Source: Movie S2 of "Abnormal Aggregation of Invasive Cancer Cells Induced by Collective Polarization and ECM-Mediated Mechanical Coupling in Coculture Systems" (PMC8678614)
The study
The authors mix highly motile, invasive MDA-MB-231 breast cancer cells with low-motility, nonmetastatic MCF-7 cells about 1:1 on a flat dish, cover them with a layer of Matrigel (about 500 µm) standing in for extracellular matrix, and ask how the matrix influences how the cells arrange themselves.

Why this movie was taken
Fluorescent beads, 2 µm across, were mixed into the gel so that its deformation could be followed together with the cells. MDA-MB-231 cells carry GFP (green); MCF-7 cells are stained with CellTracker Orange Red (red). Blue is most likely the beads, though the text does not state their colour. Confocal 3D imaging, shown as one side view with the gel above the cells; the horizontal axis is x, 0 to 2.2 mm. The vertical axis labels are partly cut off. One scan every 30 min; the printed clock runs from 0.0 to 24.5 h.

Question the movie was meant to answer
Do the two cell types and the gel around them change position over the first day, and if so, where and in which direction?

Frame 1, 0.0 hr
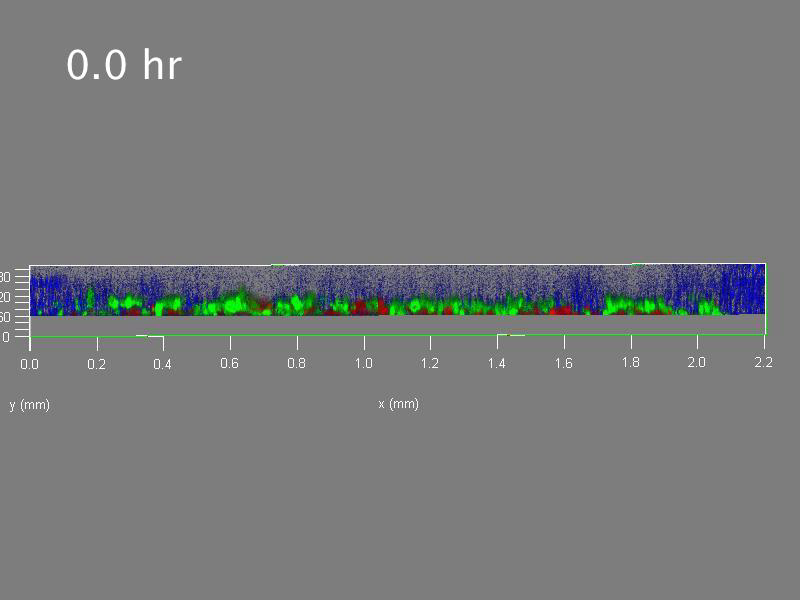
Two breast cancer lines with opposite habits share a dish floor beneath a soft Matrigel cover, and at the start they form a mixed, low layer. MDA-MB-231 cells are mesenchymal-like: other work shows they have little E-cadherin, adhere weakly to each other, and crawl by actin protrusion, integrin grip and myosin contraction. MCF-7 cells keep E-cadherin junctions, so they tend to cohere in islands and move little. Matrigel, rich in laminin and collagen IV, offers integrin ligands from above, so cells pressed between dish and gel can pull on both. Because the gel is compliant, that traction could displace it, and the gel could in turn carry cells along; the embedded beads should report such movement.

Now GFP-positive MDA-MB-231 cells and CellTracker-labelled MCF-7 cells alternate along almost the whole 2.2 mm, in small patches with no large-scale separation. Some MDA-MB-231 signal already sits above neighbouring MCF-7 cells, perhaps from piling up at seeding, though axial blur exaggerates height. The presumed bead signal fills the gel above and reaches the base at the cell-poor far right margin. A single time point cannot reveal traction or flow, so this is the reference for any later sorting, climbing or gel deformation.

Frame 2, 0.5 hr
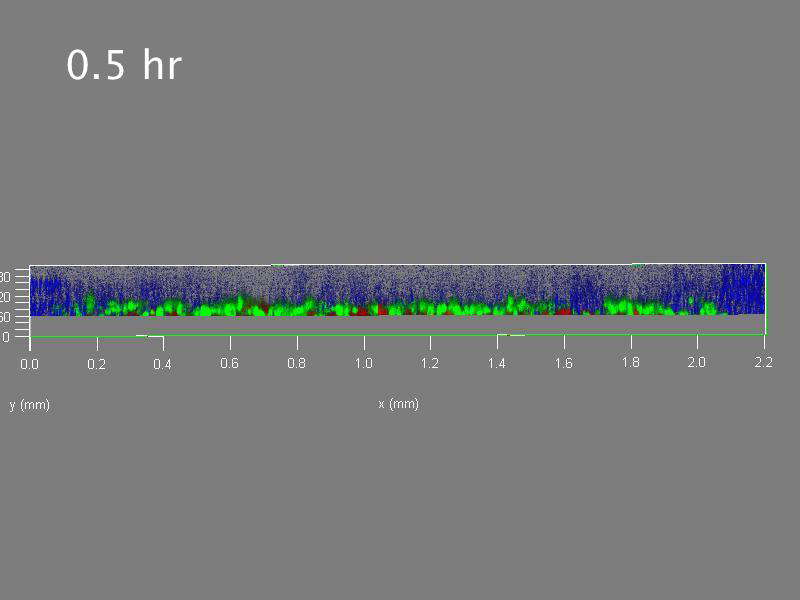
Both cell lines now sit lower in the view, closer to the dish, but they have not sorted sideways. In the middle of the field, MDA-MB-231 cells that stood above the floor with MCF-7 signal beneath them now reach the base in a flatter, more continuous band. The MCF-7 patches near 0.7 and 1.0 mm keep their places along x, yet they also sit lower, and MCF-7 signal falls to about half.

MDA-MB-231 cells could be settling and spreading, as integrin adhesions form on the dish and rounded bodies flatten. But the bead pattern in the gel above drops with them, by about 12 µm over most of the width, and spreading cells would not lower the whole gel by a cell height in 30 min. A focus shift that cuts off the lowest cells is the simplest reading, though slight early sinking of the gel is possible. No directed sideways gel flow or climbing is evident, so the earlier MDA-MB-231-over-MCF-7 arrangement should not yet be taken as active climbing.

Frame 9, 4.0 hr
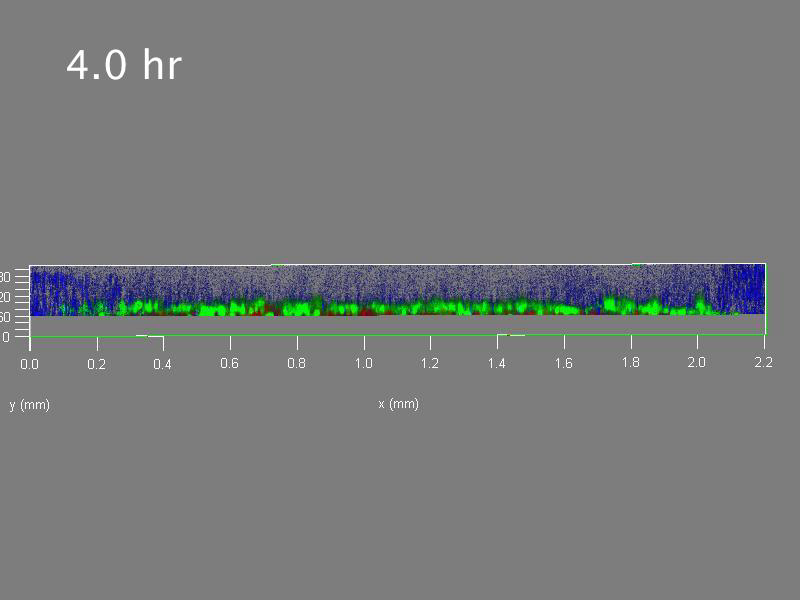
The two lines are starting to layer vertically, with MDA-MB-231 cells above and MCF-7 cells below, while they remain mixed along x. Around 1.0 mm, MCF-7 signal that reached up into the layer during the first hour or two is now mostly a thin strip at the base, and MDA-MB-231 cells form a nearly continuous band over it. The gap between the mean heights of the two signals has grown from about 11 to 17 µm since 0.5 h. Focus drift would shift both lines together, so it does not easily explain this, though MCF-7 signal is also fainter and MDA-MB-231 cells nearer the viewer could hide some of it.

Probably the motile MDA-MB-231 cells are gripping Matrigel ligands and crawling onto their cohesive neighbours, which stay on the dish.

Inward movement has also begun, from about 2 h. At the left margin a raised MDA-MB-231 group moves from about 0.17 to 0.21 mm, and streaks of bead signal beside it move the same way at roughly 10 µm/h. The right margin lags, with only a slight shift of cells and gel. Cells and gel moving together is what traction on Matrigel should produce.

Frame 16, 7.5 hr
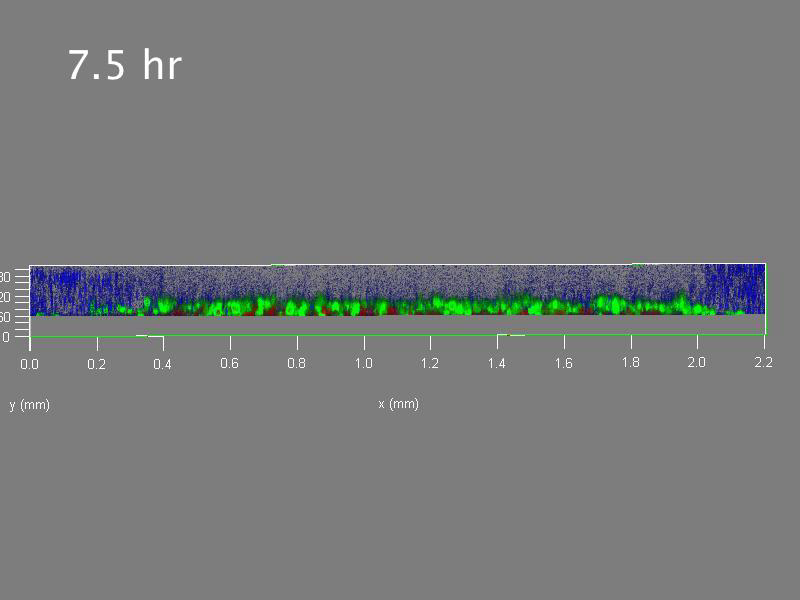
The MDA-MB-231 layer is contracting toward the middle of the field, and both ends now take part about equally. On the left, the edge of its tall part retreats from about 0.27 to 0.34 mm in small steps; on the right, the tall group near 2.0 mm moves inward by about as much, to 1.94 mm. A few MDA-MB-231 cells stay low on the floor, most clearly near 2.13 mm on the right, where they do not move, so mainly the raised cells, those most in contact with gel, have drawn in.

The gel moves with them. Streaks of bead signal, probably small groups of beads, travel inward at about 8–12 µm/h at both sides, including beyond the raised cells, while those over the middle stay put. Shadowing by cells could brighten the beads as an edge withdraws, but it would not carry a pattern of streaks along in gel that has no raised cells beneath it. Myosin-driven traction through integrins is the likely cause.

Layering holds but advances little: MDA-MB-231 and MCF-7 signals both rise by a few micrometres, as a small focus drift would give, and MCF-7 patches still reach up between MDA-MB-231 cells.

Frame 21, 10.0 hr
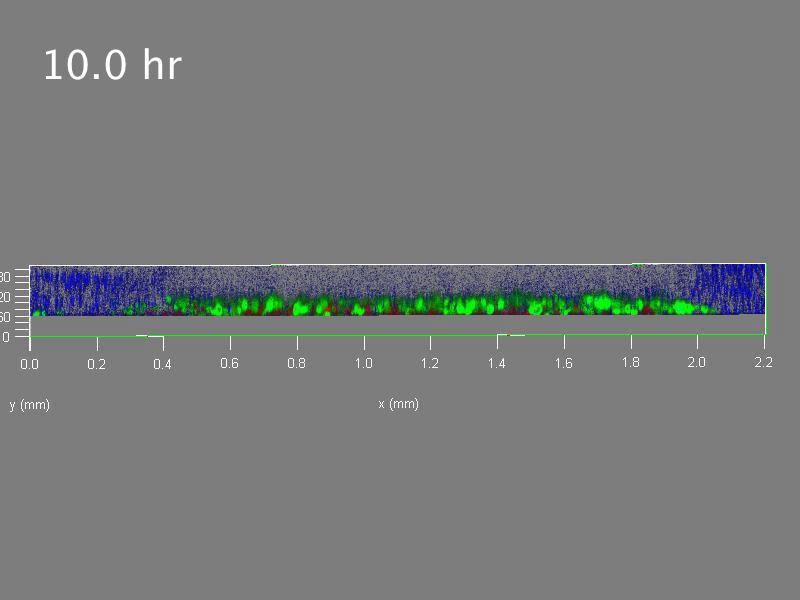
The MDA-MB-231 layer and the gel keep contracting toward the middle from both ends. The tall left edge retreats from about 0.34 to 0.41 mm in repeated small steps, roughly 30 µm/h. On the right, the scattered floor-level cells, which held at about 2.13 mm until 8.5 h, now give way: the outermost of them shift inward to about 2.05 mm by 10 h and join the layer. Probably their dish adhesions yield once cells or gel pull hard enough. At the far left margin a few floor-level cells remain.

Farther in, a bright MDA-MB-231 group near 0.7 mm moves only about 25 µm and one near 0.8 mm about 10 µm, so the margins compact against a steadier interior, as expected if pulls balance there but are unopposed at an edge. Bead streaks follow the same gradient, at about 12–19 µm/h near both margins and near zero in the middle. Crawling alone could give the cells this speed, but it would not require gel outside the cell edge to move inward with them.

Faint basal MCF-7 signal now lies at, or just outside, the left MDA-MB-231 edge, probably uncovered as that layer withdrew. Layering has advanced little, with MDA-MB-231 cells still reaching the floor in places.

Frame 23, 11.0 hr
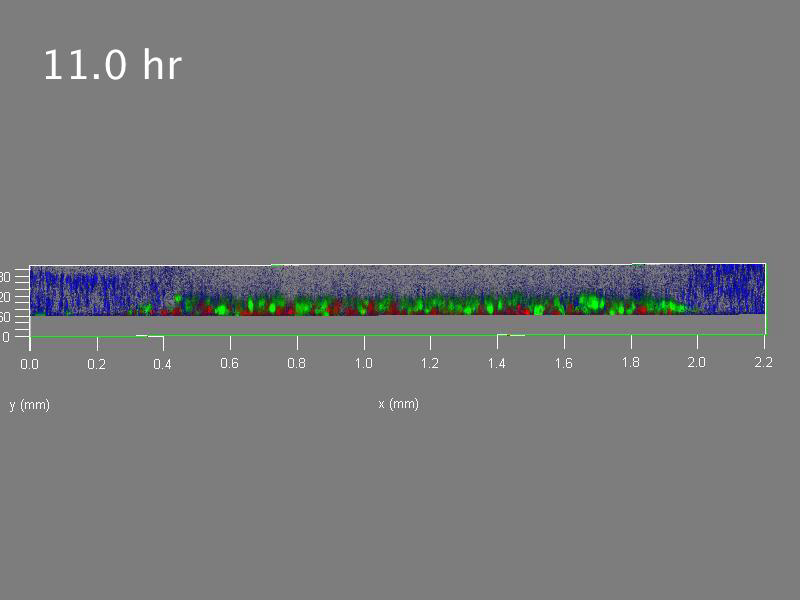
Contraction quickens on both sides, and most visibly on the right. There the outer edge of the MDA-MB-231 cells withdraws about 0.09 mm, from roughly 2.05 to 1.96 mm, over two successive scans, as the low cells at that margin continue to be drawn in. The raised group near 1.7 mm moves inward only about 20–25 µm and the floor-level cell near 1.52 mm stays put, so movement fades toward the interior, as expected for compaction from a free margin. The left tall edge advances a further 0.03 mm or so. Gel moves in at about 20 µm/h at both margins and near 30 µm/h just inside the right edge, so it speeds up along with the cells. An MCF-7 patch near 1.87 mm also shifts about 20 µm inward, probably carried along by neighbours or gel.

Basal MCF-7 signal abruptly becomes about three times stronger from about 0.35 to 1.9 mm, while GFP drops by roughly a third at every height, mainly in one scan. The patches brighten across the whole width without moving, so this is most simply a change in detection or display. It reveals MCF-7 cells that were already there and does not show that MDA-MB-231 cells left the floor. Layering is easier to see, but not shown to have advanced.

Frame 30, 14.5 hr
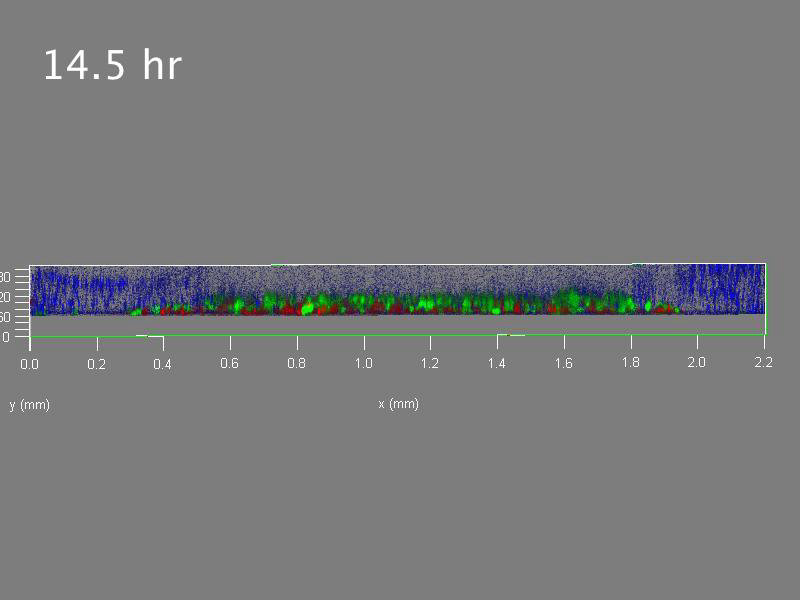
The two lines are now separating at the margins: the raised MDA-MB-231 layer pulls inward while the outer MCF-7 cells stay behind on the dish. On the right, the tall GFP edge withdraws from about 1.95 to 1.80 mm, mostly after 12 h, and the base of the layer stops near 1.94 mm, exposing a low MCF-7 shelf with only a few small MDA-MB-231 cells. On the left the tall edge reaches about 0.53 mm, while MCF-7 signal remains basal out to about 0.33 mm.

The MCF-7 patch that had been drawn inward on the right reverses, from about 1.85 mm at 11 h back out to 1.90 mm by 13 h, just as the raised layer passes over it. Probably it was under load and relaxed or respread when that layer let go, which anchored, cohesive cells could do. Other MCF-7 patches still near the raised layer, such as those near 0.53 and 0.76 mm, creep inward 20–45 µm.

The raised group near 1.68 mm travels about 50 µm inward, whereas a floor-level MDA-MB-231 cell near 1.40 mm hardly moves, so height matters as well as distance from the margin. Gel near the cell edges moves in at about 25–30 µm/h, passing over the exposed shelves, but much more slowly just above the dish. The gel is therefore shearing, dragged by the cells above and held near the floor.

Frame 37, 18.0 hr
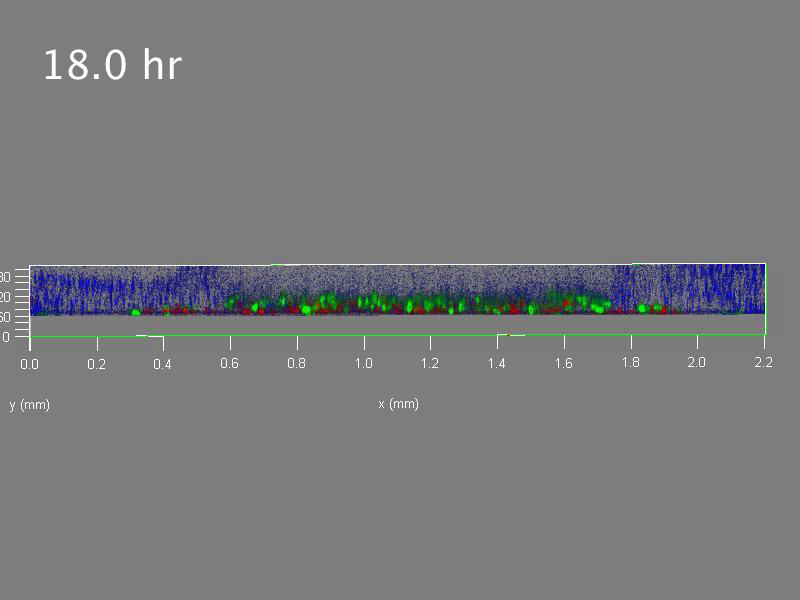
The raised MDA-MB-231 layer keeps contracting toward the middle, but more slowly at its right side, while MCF-7 cells stay on the dish. Its tall edges move from about 1.80 to 1.73 mm on the right and from 0.53 to 0.59 mm on the left, roughly 20 µm/h each, so contraction is nearly symmetric. The MCF-7 shelves they leave bare barely change their outer limits, near 0.33 and 1.92 mm. A few floor-level MDA-MB-231 cells also stay behind, near 0.32 and 0.83 mm, which supports dish adhesion as the anchor rather than cell type alone.

The layer has not clearly grown taller, so the lost width may have gone into denser packing or the unseen depth axis. Sorting is incomplete: some MCF-7 signal remains within the raised layer near 1.6 mm.

Gel above the shelves still follows the cells, with bead streaks moving inward at roughly 12–20 µm/h over MCF-7 patches that stay in place. Farther out, toward both ends of the field, the gel has slowed to about 5 µm/h. The steep bead boundary above each cell edge may still owe something to shadowing, but the travelling streaks show real gel displacement. Traction by the MDA-MB-231 cells is the likely cause, although no force is measured.

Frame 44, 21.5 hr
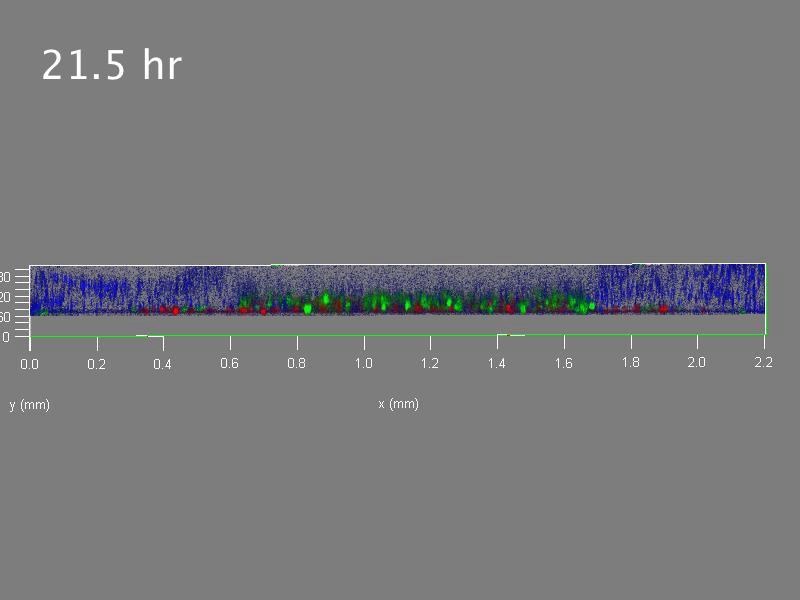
The raised MDA-MB-231 layer is still contracting inward, but at about half its earlier rate. Its tall edges shift from about 0.59 to 0.63 mm and from 1.73 to 1.69 mm, roughly 10–12 µm/h each. The pull may be approaching balance as packed cells and strained gel resist further shortening, although weakening traction would look the same.

Gel over the shelves slows as well, to about 5–10 µm/h, and beyond them, toward both ends of the field, it has practically stopped. Gel between those stationary ends and the moving cells should therefore be stretching, as expected for an elastic layer loaded by a contracting sheet.

The exposed shelves are now almost entirely MCF-7, with patches near 0.44 and 1.90 mm and outer limits little changed. The stranded MDA-MB-231 cell near 0.32 mm disappears by 19 h, with no visible inward track, and those near 1.85–1.9 mm fade by the end. They may have crawled elsewhere, detached or died, but GFP also dims by about a third overall in this interval, so fading alone is weak evidence of loss. Dish adhesion, which I offered at 18.0 h as their anchor, may have held them only temporarily, while the floor-level cell near 0.83 mm stays put.

Some MCF-7 signal still reaches up into the layer near 1.4–1.5 mm, so layering remains incomplete.

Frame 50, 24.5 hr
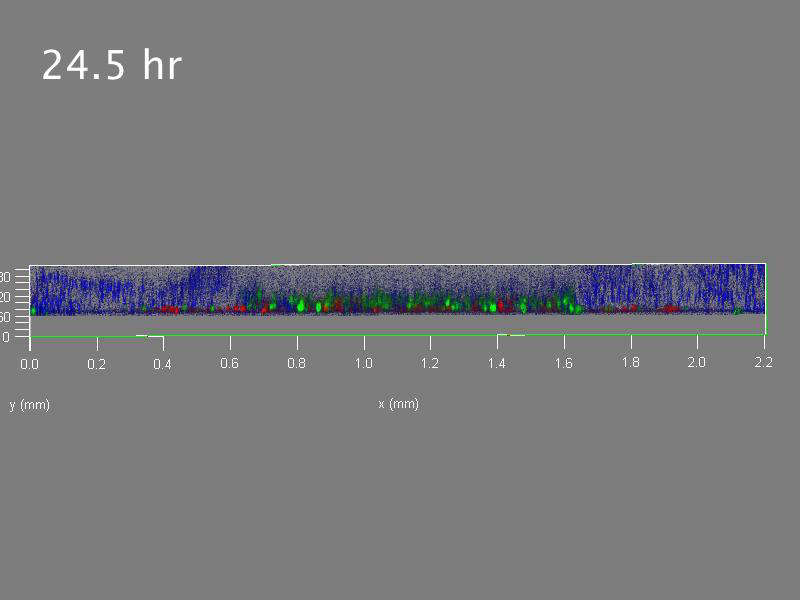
The raised MDA-MB-231 layer is still contracting, now mainly from the right, so it has not reached mechanical balance there. That tall edge moves from about 1.69 to 1.64 mm, while the left shifts only 10–20 µm. The raised layer now spans about 1.0 mm, against nearly 1.8 mm at 4 h.

MCF-7 cells do not follow: their outer patch near 0.44 mm holds or shifts slightly outward, and the one near 1.90 mm moves outward by about 25 µm, perhaps by spreading, so anchored cells and contracting cells are increasingly separated. Layering is still incomplete, with MCF-7 signal rising among MDA-MB-231 cells near 1.4 mm.

The floor-level MDA-MB-231 signal near 0.83 mm widens, then resolves into two bodies about 50 µm apart. This could be a division or two overlapping cells crawling apart.

Bead streaks close to the right edge still move inward, at about 7–12 µm/h, and more slowly at the left edge, while gel near both ends of the field is still. Upper MDA-MB-231 cells thus withdraw over anchored MCF-7 cells and the Matrigel next to them moves too. The movie shows that displacement directly; which side pulls is inferred, although cells dragging gel is much likelier than gel shrinking by itself, because the motion speeds up and slows down with the cells.

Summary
Two breast cancer lines that start mixed beneath Matrigel separate by height, then the upper population contracts and the gel moves with it. At 0.0 h MDA-MB-231 and MCF-7 cells alternate along almost the whole 2.2 mm. By 4.0 h MDA-MB-231 cells tend to lie above MCF-7 cells, with their mean heights about 17 µm apart; the brighter basal MCF-7 signal at 11.0 h comes with a field-wide change in signal level and is not further layering. From about 2 h on the left, and soon after on the right, the raised MDA-MB-231 layer withdraws from both margins, fastest at 10–14.5 h. It slows by 21.5 h but is still shortening at 24.5 h, from nearly 1.8 mm at 4 h to about 1.0 mm. Outer MCF-7 cells stay on the dish, leaving exposed shelves. The likely mechanism is myosin-driven traction by MDA-MB-231 cells on laminin and collagen IV, dragging gel along, while dish adhesions and E-cadherin junctions hold MCF-7 cells. In other work MDA-MB-231 cells strained collagen gels more strongly than MCF-7 cells [PMC3316584], and multicellular pulling on Matrigel by another carcinoma line needed myosin II [PMC6834294]. This movie shows the motion, not these molecules.

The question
Yes, for all three. MDA-MB-231 cells move inward from both ends, most strongly at the margins and in the raised layer, as 4.0, 11.0, 18.0 and 24.5 h show. MCF-7 cells in the exposed shelves hold their positions at 18.0 and 24.5 h; those under or beside the raised layer creep inward a few tens of micrometres, and one patch on the right is drawn in and then moves back out between 11 and 13 h. The gel moves inward too: streaks of bead signal can be followed along x at both sides, at about 10 µm/h early, 25–30 µm/h beside the cell edges at 11–14.5 h, and 5–12 µm/h at the end. The middle stays still. Shadowing may sharpen the bead boundary but cannot move streaks lying outside the cell layer. Active climbing is not shown, because occlusion and focus shifts affect vertical positions. Movement in depth is invisible here.

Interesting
First, gel motion differs by place. Over the left shelf from 11 h the gel moves freely at mid height but hardly at all just above the dish, and by 18–21.5 h gel at the ends of the field has stopped while gel next to the cells still advances. The gel is probably sheared and stretched as well as carried along. Confidence is moderate, because beads blur vertically and the view is a projection; track single beads in 3D, with cell-free gel and blebbistatin controls.

Second, the MDA-MB-231 layer nearly halves in width without growing clearly taller, while total GFP falls by about 70% after 13 h. Cells may pack tightly, contract in depth, leave or die, or GFP may bleach. The mismatch is fairly clear, its cause is not; count nuclei in full 3D with a death marker.

Third, contact with dish or gel may govern movement more than cell identity. Floor-level MDA-MB-231 cells at the right margin stay still until 8.5 h and are then drawn in, those near 0.32 and 0.83 mm lag behind, and an MCF-7 patch is pulled in and then springs or spreads back as the raised layer leaves it. Confidence is moderate; vary dish coating and block β1 integrin while tracking individual cells.

